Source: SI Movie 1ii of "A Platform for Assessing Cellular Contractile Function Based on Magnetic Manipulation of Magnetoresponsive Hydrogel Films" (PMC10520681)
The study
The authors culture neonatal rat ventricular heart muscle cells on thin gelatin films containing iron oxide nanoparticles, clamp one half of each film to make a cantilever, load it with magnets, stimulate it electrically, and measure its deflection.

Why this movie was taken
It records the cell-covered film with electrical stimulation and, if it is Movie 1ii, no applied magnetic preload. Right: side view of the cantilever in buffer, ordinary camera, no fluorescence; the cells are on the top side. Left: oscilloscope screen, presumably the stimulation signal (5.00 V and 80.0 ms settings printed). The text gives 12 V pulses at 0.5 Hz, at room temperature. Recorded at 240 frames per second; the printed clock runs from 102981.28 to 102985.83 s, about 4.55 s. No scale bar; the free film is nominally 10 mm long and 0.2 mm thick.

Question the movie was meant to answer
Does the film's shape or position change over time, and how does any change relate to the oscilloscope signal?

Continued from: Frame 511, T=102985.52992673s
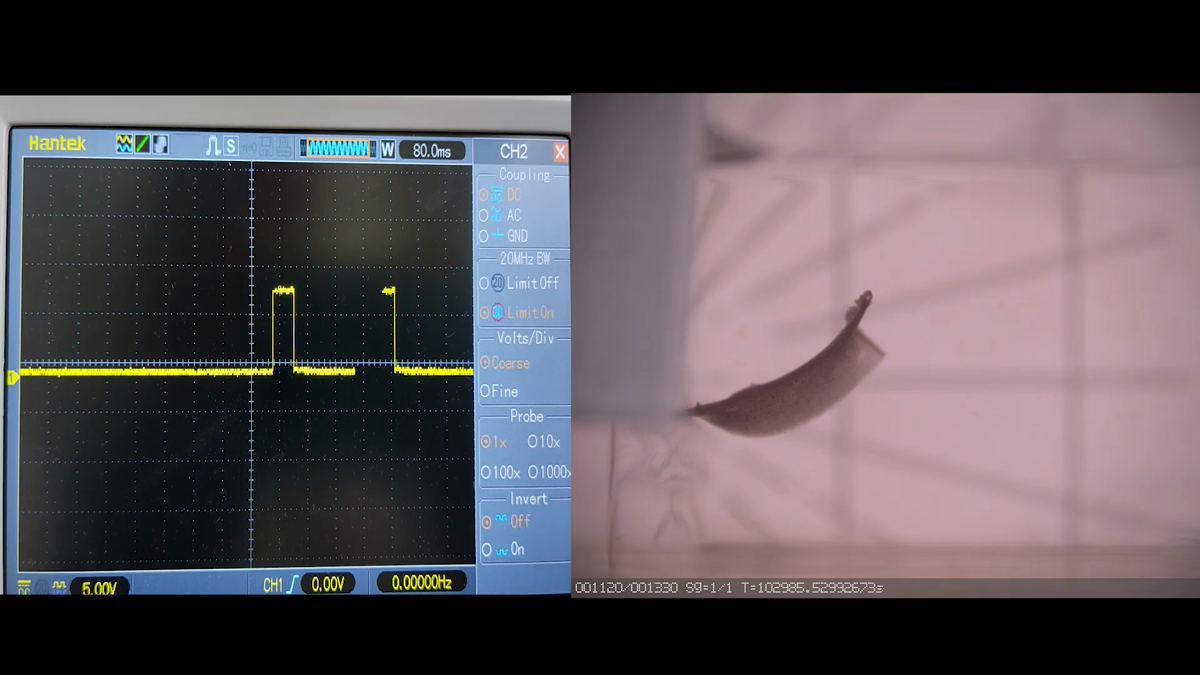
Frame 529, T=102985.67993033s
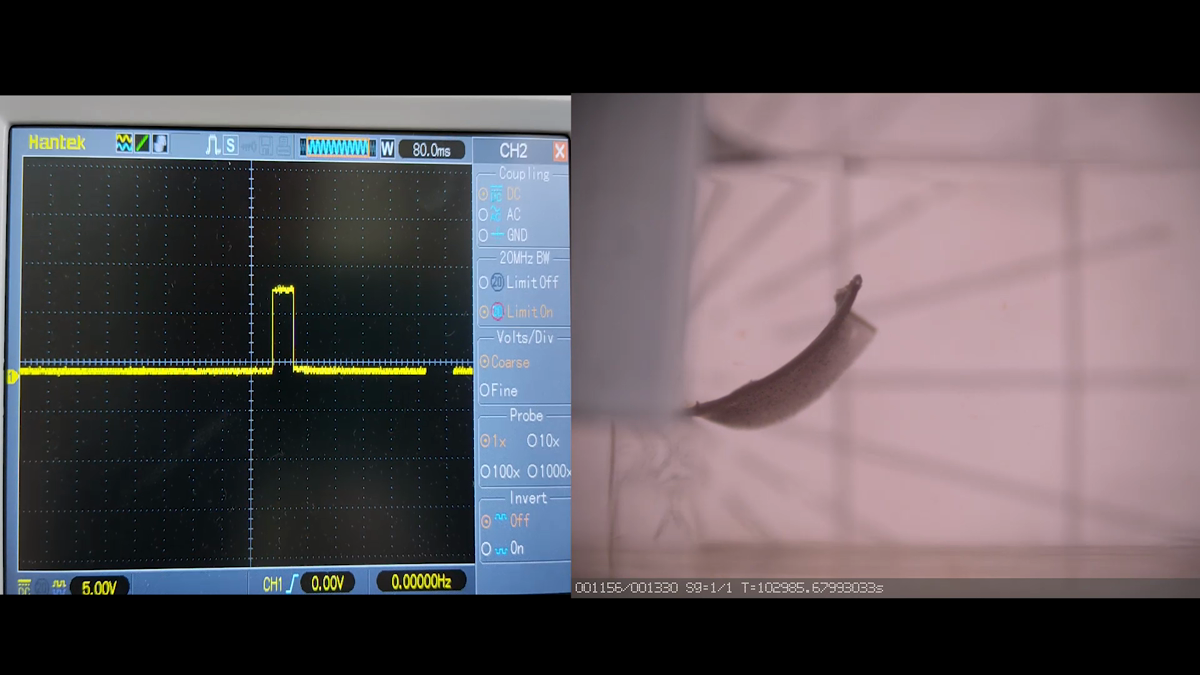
The heart muscle cells bring their fifth twitch to its peak, where their pull and the gelatin's recoil are almost in balance. The film's free end keeps rising and drawing back toward the clamp, but each 25 ms step is smaller. By 985.65–985.68 s it is practically still, with no clear reversal, so relaxation is not yet visible.

This standstill falls about 0.4 s after the apparent pulse onset, as the earlier beats predicted, and about 1 s after the fourth peak. The trace stays at baseline, so the cells hold the bend without the field. Attached cross-bridges are probably near their maximum or starting to decline. Calcium may already be falling, since force in heart muscle generally lags it, but deflection cannot show this.

The lower corner of the free end rises more than the curled tip before it too nearly stops, and the oblique face narrows, so the apparent twist levels off with the bend.

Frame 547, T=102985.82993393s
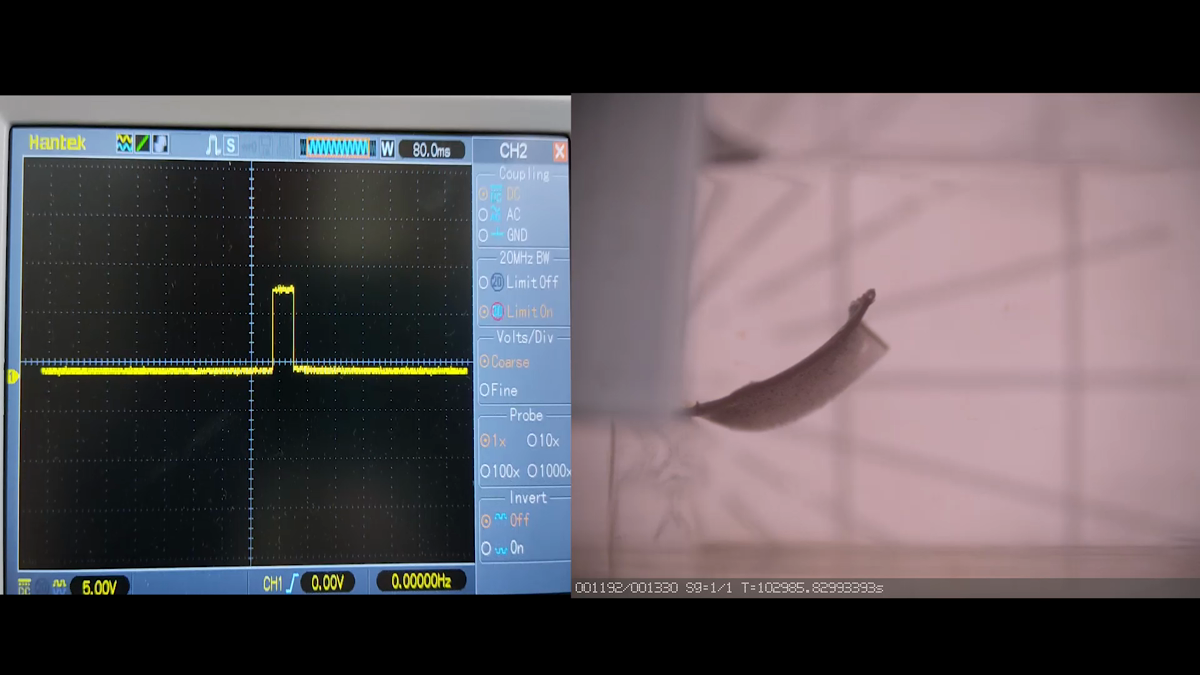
The heart muscle cells turn from peak contraction to relaxation for the fifth time, and the gelatin starts springing the film outward. The free end is nearly still until about 985.70 s, is just turning downward by 985.73 s, then falls and swings away from the clamp faster before approaching a steady pace. This rounded turn again suggests cross-bridges detaching gradually, probably as calcium leaves troponin. The lower corner drops slightly further than the curled tip and the oblique face widens, so the apparent twist starts to unwind.

The turn comes a little over 0.4 s after the apparent pulse onset, with the trace at baseline; the displayed pulse is the one that preceded this twitch. Five similar beats support a brief electrical trigger, with the cells and film setting the later time course. Without an unpaced interval or a changed rate, a coincident spontaneous rhythm is not strictly excluded. This final relaxation is incomplete, so return to the earlier low point is untested here.

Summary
Heart muscle cells on a clamped gelatin film act as a muscle working against a spring. When they shorten together, the film bends toward their face; as their force fades, elastic recoil unbends it. Over 4.55 s the film goes through five such twitches. Each rise starts near a pulse (onsets about 981.24, 982.23, 983.22, 984.22 and 985.21 s, each uncertain by a few hundredths of a second), begins slowly and peaks 0.4–0.5 s later (about 981.69, 982.68, 983.68, 984.67 and 985.67 s). Relaxation then takes most of the remaining cycle. Four relaxations run to a low point; the fifth is cut off at 985.83 s. Peak heights agree within about 2%. The posture at 982.28 s closely matches that at 981.28 s, so the bend is reversible and the opening shape was the between-beat curve, just as a new rise began. Pulses last about 60 ms, and most of each rise follows them. This fits a trigger followed by calcium-driven cross-bridge recruitment and then calcium clearance, although neither calcium nor force was measured.

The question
The film clearly changes shape, but its link to the signal is only partly answered. Its free end rises and draws toward the clamp while the root stays fixed: compare the low frames at 981.28 and 982.28 s with the strongly bent film at 985.68 s, at a peak. Five pulses pair one-to-one with five rises (starts visible at the opening of the 981.28–981.46 s interval and in the 982.11–982.28, 983.08–983.53, 984.11–984.49 and 985.18–985.43 s intervals). Each peak and reversal occurs with the trace at baseline. The tip's upward turn and the pulse coincide within about 50 ms, so the delay between stimulus and contraction cannot be read and depends on how well the panels were synchronized. Pacing is the best explanation. Neonatal rat heart cultures do beat unpaced, but in one study of light-paced monolayers they did so irregularly at about 0.3 Hz and followed faster pacing [PMC5431527]. No unpaced interval or rate change here excludes a matching spontaneous rhythm. The roughly 1 s spacing disagrees with the stated 0.5 Hz; the scope sweeps at the rate its own time setting implies, so a clock error is unlikely to explain it. The study's other stimulation movie also shows the magnet stack and this one does not, which supports its being Movie 1ii.

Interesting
1. The cells start each new twitch as the film reaches its low point, with no visible rest. Residual tension may persist between beats, so a baseline taken here might underestimate total contraction. The missing pause is clear; residual tension is uncertain. Slower pacing, then myosin inhibition with blebbistatin, would reveal the passive curve, ideally with calcium imaging.

2. The film's oblique face narrows with contraction and widens with relaxation, and its lower corner moves more than the curled tip. A film moved by magnets in the companion movie does the same as it rises and falls, so oblique cell alignment is not needed; film geometry and viewing angle, perhaps with passive twist, are enough. A contribution from uneven cells is possible but unsupported. Driving one film through the same heights by magnets and then by its cells, with a second camera, would isolate any cell-made twist.

3. At each of the four onsets seen from the preceding fall, the tip turns upward first and the turn spreads to the near-clamp part over about 0.1 s, while that part briefly sinks several times faster. Buffer drag and bending mechanics could produce this even if all cells pull at once, because the free end is easiest to lift and the base is pressed down in reaction; distal cells activating earlier would also fit. The sequence is certain; its cause is not, and I favour mechanics. Optical mapping of voltage or calcium along the film, and a magnet-driven step bend of a cell-free film, could separate them.

